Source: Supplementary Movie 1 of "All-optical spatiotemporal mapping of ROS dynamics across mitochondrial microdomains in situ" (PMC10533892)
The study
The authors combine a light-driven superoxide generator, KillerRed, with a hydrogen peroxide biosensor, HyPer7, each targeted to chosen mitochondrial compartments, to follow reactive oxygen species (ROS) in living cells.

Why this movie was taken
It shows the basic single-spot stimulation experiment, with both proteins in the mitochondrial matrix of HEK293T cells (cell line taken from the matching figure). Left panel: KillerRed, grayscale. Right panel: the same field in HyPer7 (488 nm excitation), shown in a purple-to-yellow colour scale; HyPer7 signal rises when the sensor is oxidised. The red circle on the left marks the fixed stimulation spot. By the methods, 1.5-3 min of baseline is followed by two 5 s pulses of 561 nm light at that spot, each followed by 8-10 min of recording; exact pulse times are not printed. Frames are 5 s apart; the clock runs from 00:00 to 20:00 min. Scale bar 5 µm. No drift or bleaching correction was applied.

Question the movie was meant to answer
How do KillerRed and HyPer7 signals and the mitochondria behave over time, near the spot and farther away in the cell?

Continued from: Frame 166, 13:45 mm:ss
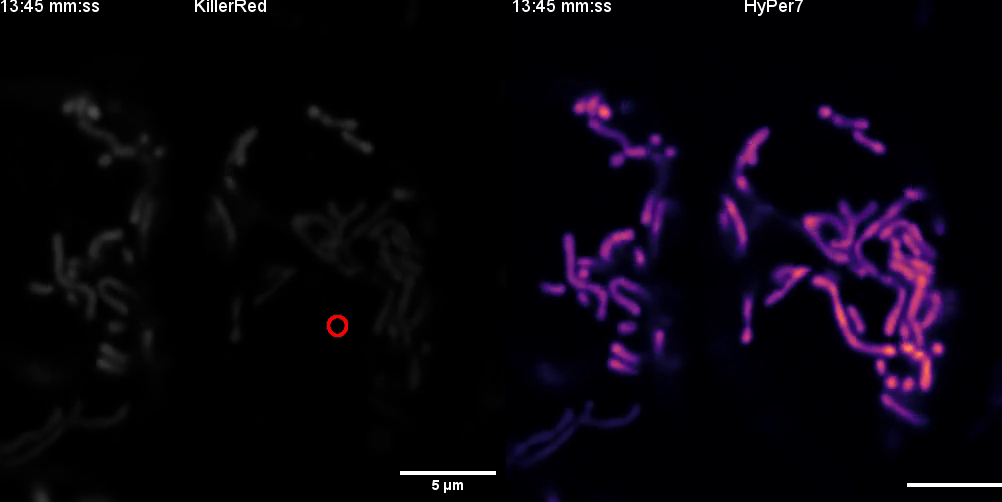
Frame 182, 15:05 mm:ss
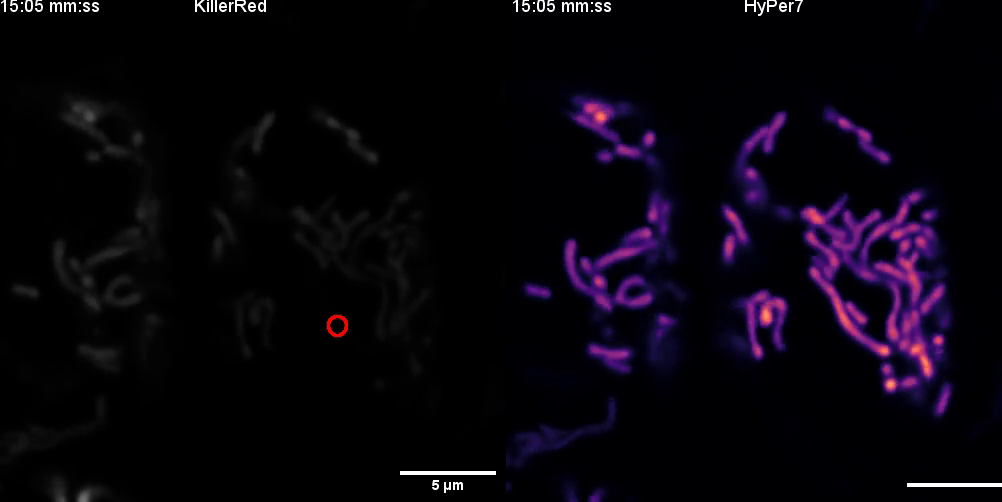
The targeted mitochondrion is still moderately oxidised more than four minutes after the second pulse. HyPer7 along its long arm shows no convincing decline, so sensor reduction remains slow. Its upper end curls into a small hook by 14:25, then settles against the meshwork by 14:40. No KillerRed visibly returns, although the meshwork's own KillerRed is now too dim for a sensitive matrix-mixing test.

The hairpin that had approached the target withdraws without a lasting connection. It folds into a compact body by 14:00-14:10, brightening in both markers, then reopens as an arch beside a neighbouring rod. This reversal strengthens the earlier view that folding, rather than peroxide, drives much of its brightness.

The meshwork loop opens at one corner by 15:05, so its earlier closure was temporary, whether by fusion or overlap. Farther away, another hairpin curls into an apparent ring, and a beaded piece straightens alongside a neighbour. Neither shows a sustained HyPer7 surge, so this is probably ordinary remodelling.

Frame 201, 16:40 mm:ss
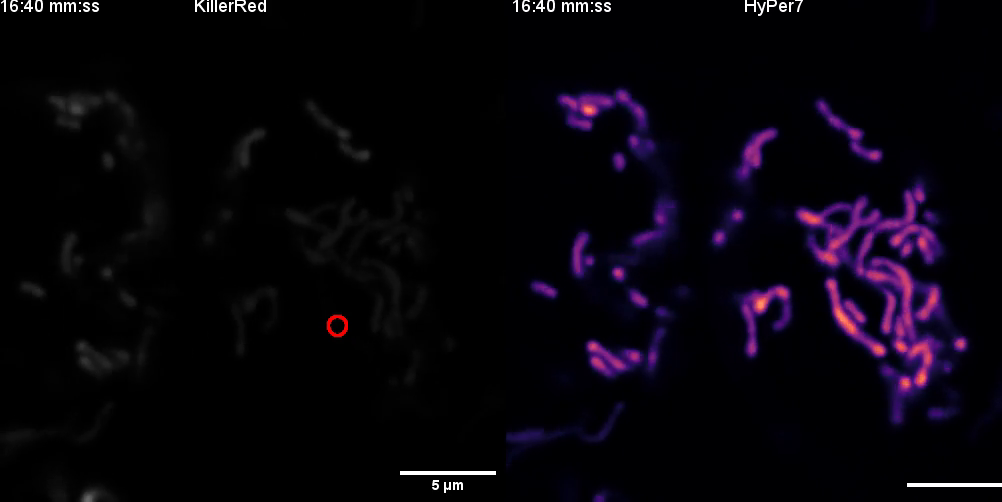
The targeted mitochondrion remains oxidised nearly six minutes after the second pulse, so sensor reduction is slow or some peroxide production persists. HyPer7 stays raised along its long arm, with no new pulse-like surge. The arm looks shorter and thicker by 16:40, with a small gap between its upper end and the meshwork. Retraction or tilting could cause this, and the denser matrix may account for its slightly brighter look. No KillerRed appears in it, so the contact again looks reversible.

Mitochondria far from the spot change more. The ring stays closed until 15:35, opens by 15:50, and leaves short pieces by 16:10, consistent with fission or an overlap coming apart. Two nearby rods meet end to end at about 15:20, separate by 15:50, then fade to two small bodies. Elsewhere, a thin link between a cluster and a short tubule is lost by 15:50, and the cluster later extends an arch. The fading affects both markers, so movement through focus probably contributes. Fragmentation here follows no HyPer7 surge, so it again need not reflect local oxidation.

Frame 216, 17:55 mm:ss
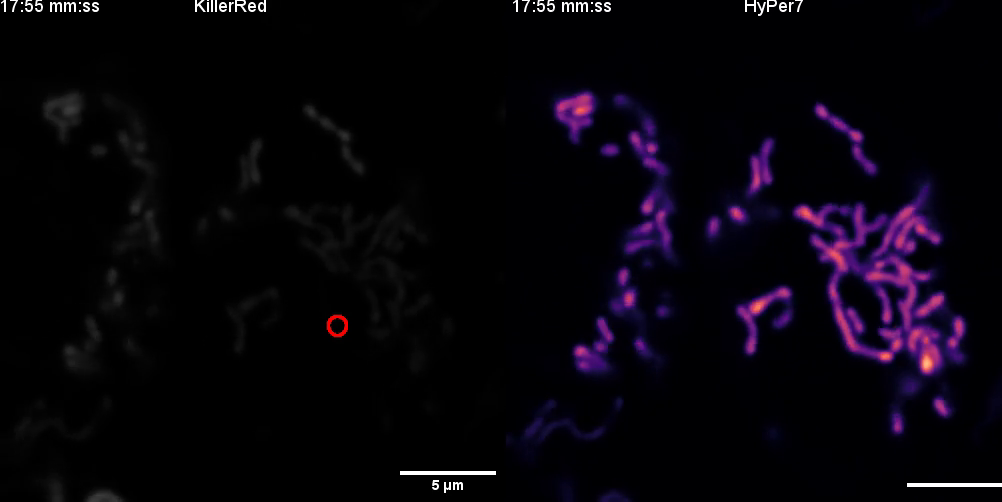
The targeted mitochondrion stretches out again and rejoins the meshwork, with no new oxidation burst seven minutes after the second pulse. By 17:20 its upper end meets the meshwork, and its lower end later extends toward the neighbouring cluster. The arm becomes thinner and somewhat dimmer in HyPer7, so its earlier brightness probably came partly from denser or thicker matrix. Some sensor reduction could contribute. Meshwork KillerRed is too faint to show whether this contact is fusion or tethering. One body in the nearby cluster grows brighter, probably through folding or overlap, although local oxidation cannot be excluded.

Farther away, a kinked mitochondrion resolves into two parallel rods by 17:20, through fission or overlapping rods parting. A blurred body sharpens into paired rods by 17:05, which then slide past each other. One of the two small bodies dims by 17:20 and returns by 17:55, supporting focus rather than redox change. The distant arch loses its link to its cluster by 17:40, which folds compactly. Motility therefore continues without a general HyPer7 surge.

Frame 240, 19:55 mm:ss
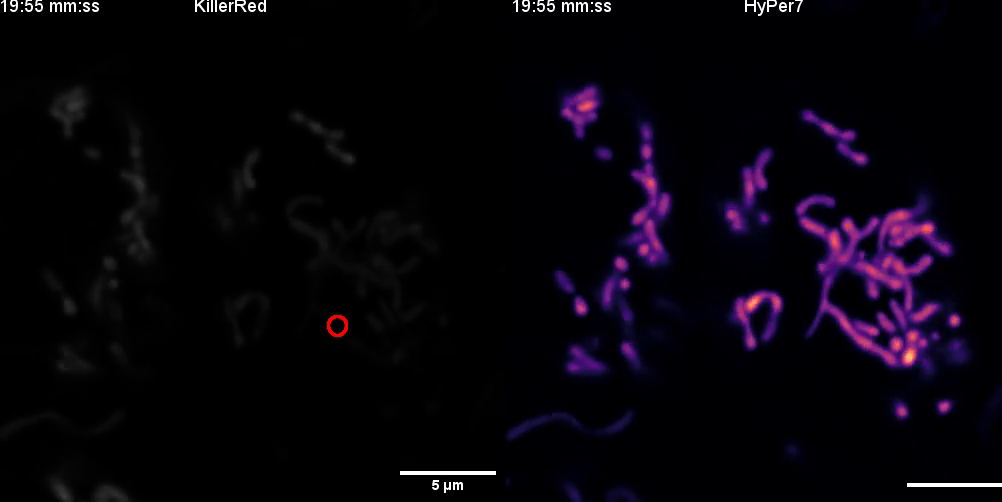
The targeted mitochondrion now appears to fuse with the meshwork. Faint KillerRed enters the limb joining them between 19:25 and 19:35, then spreads past the bend into the long arm and a new thin process by 19:45-19:55. It reaches roughly a third of the meshwork's level in the limb and less in the arm. HyPer7 in the limb falls as KillerRed arrives, so focus cannot explain the gain, and incoming, less oxidised matrix could explain the fall. After minutes of contact without mixing, this shows that an oxidised, bleached mitochondrion can still fuse.

The process starts from the kink seen at 18:55, which becomes a junction by 19:15, and it lengthens away from the meshwork until 19:55. It gains faint KillerRed with the target, so it is probably part of it. In other cells, kinesin can pull such tubules along microtubules, so a motor may be acting.

HyPer7 in the long arm is back near its level before the second pulse, still above baseline. In the nearby cluster, a bright folded mitochondrion resolves into short pieces, by stress-induced or ordinary fission or by tilting. Farther away, a meshwork rod joins a neighbouring end into a hook by 19:55, through fusion or overlap.

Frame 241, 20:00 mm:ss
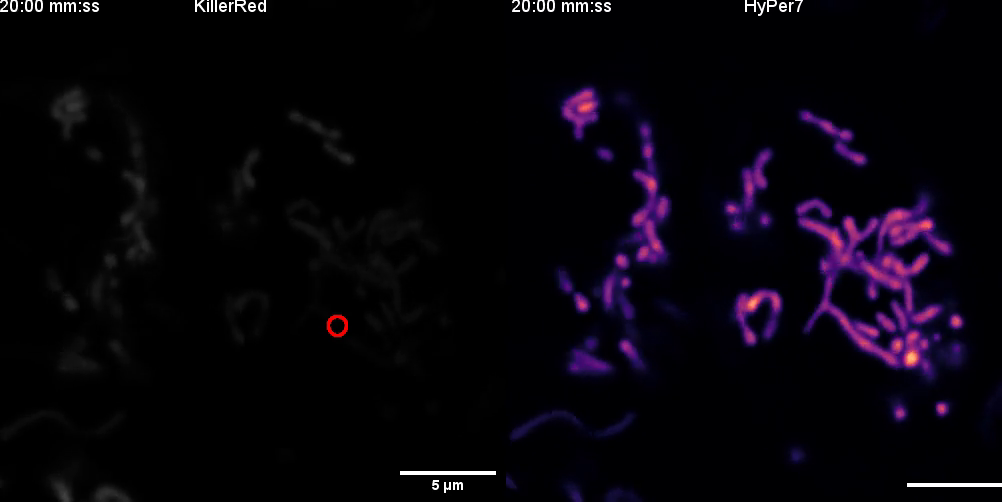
The targeted mitochondrion does not visibly change its redox state in these last 5 s. HyPer7 stays raised along its long arm, only modestly above the meshwork, and the small body by its lower end is still the brightest. Sensor recovery takes minutes, so no visible step is expected here. The thin process keeps its length and junction and only swings slightly outward, so its growth has at least paused. The faint KillerRed that entered from the meshwork stays in the limb, arm and process, so the mixing is not a one-frame flicker.

The meshwork's hook changes most. Its curved end folds more tightly, and a narrow gap now separates it from the rod it appeared to join at 19:55. This weakens the fusion reading for the hook and favours brief end-to-end contact or overlap, although rapid fission or a neck out of focus remains possible. No HyPer7 surge accompanies it.

The movie therefore ends with the target partly recovered, apparently sharing matrix with the meshwork, and with shape changes continuing in mitochondria beyond it.

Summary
These HEK293T mitochondria carry a light-driven superoxide source, KillerRed, and a peroxide sensor, HyPer7, in the same matrix. From other work, SOD2 converts superoxide to peroxide, thioredoxin-dependent systems clear the peroxide and reduce the sensor, and the cytosol is a strong peroxide sink [PMC13158620]. At 00:00 the target tubule's HyPer7 matches its neighbours. The first pulse (01:20-01:25) doubles HyPer7 along the whole visible target and removes almost all its KillerRed. HyPer7 then falls gradually: about 40% of the rise is gone by 05:55, half by 08:40, and some 60% by 10:40. The second pulse (10:40-10:45) raises HyPer7 by about 40%, to nearly the first peak, and reaches neighbours too; more than half of this decays by 12:20, a plateau follows, and by about 18:00-20:00 the arm is near its level before that pulse. The target bridges to a branched neighbour (about 03:55-06:40) and touches the meshwork (from 08:40) without detectable matrix mixing, but appears to fuse with a rounded body (10:10-10:15) and with the meshwork (19:25-19:45). Mitochondria near and far bend, join, separate and move through focus throughout, mostly without HyPer7 surges.

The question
The movie answers this partly. Near the spot, KillerRed drops as HyPer7 rises (01:25, 10:45). KillerRed returns to the target only faintly, and only when neighbours appear to fuse with it; HyPer7 falls over minutes. KillerRed loss grades with distance: nearly complete in the target, about 30% then 40% in the meshwork at the two pulses, and only about a tenth far away, which points to scattered light. Distant mitochondria show no comparable pulse-linked HyPer7 rise. Their KillerRed also fades gradually, and in the study's unstimulated control movie KillerRed fell by about a third and HyPer7 drifted up by roughly a tenth in 20 minutes, so small slow changes here need not come from the pulses. The target's long arm survives both pulses, so oxidation causes no immediate wholesale fragmentation. The movie cannot show whether oxidation changes remodelling rates, or fully separate peroxide spread from stray light. Single-excitation HyPer7 also mixes oxidation with pH, thickness and focus.

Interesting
1. Contacts had different outcomes. KillerRed boundaries persisted for minutes at the branched neighbour (03:55-06:40) and meshwork (08:40-10:40), but KillerRed drained from the rounded body toward the target at 10:10-10:15 and entered the target from the meshwork at 19:25-19:45. Oxidised mitochondria can thus tether without visible mixing and can also fuse. Another movie of this study, cropped from the same region, is titled as transient hyperfusion of oxidised mitochondria; one cell here cannot show that oxidation raises fusion. Confidence in mixing is fairly high, in its cause low. Test with photoactivatable matrix GFP, an outer-membrane marker and OPA1 or mitofusin loss, comparing oxidised with unstimulated pairs.

2. The second rise was about half as large as the first, although little KillerRed remained, and it decayed faster at first. KillerRed depletion or a partly oxidised sensor could limit it (moderate confidence); antioxidant adaptation is speculative. Test with dose-matched pulses in fresh cells, ratiometric HyPer7, a peroxide-insensitive HyPer7 control and thioredoxin reductase inhibition.

3. Neighbours that appeared separate also gained HyPer7 while losing KillerRed, at both pulses. Stray light could explain this at either pulse, and hidden matrix continuity at the first; peroxide crossing the cytosol seems less likely. Confidence is moderate. Test with three-dimensional imaging, cells in which only some mitochondria carry KillerRed, and a cytosolic HyPer7.

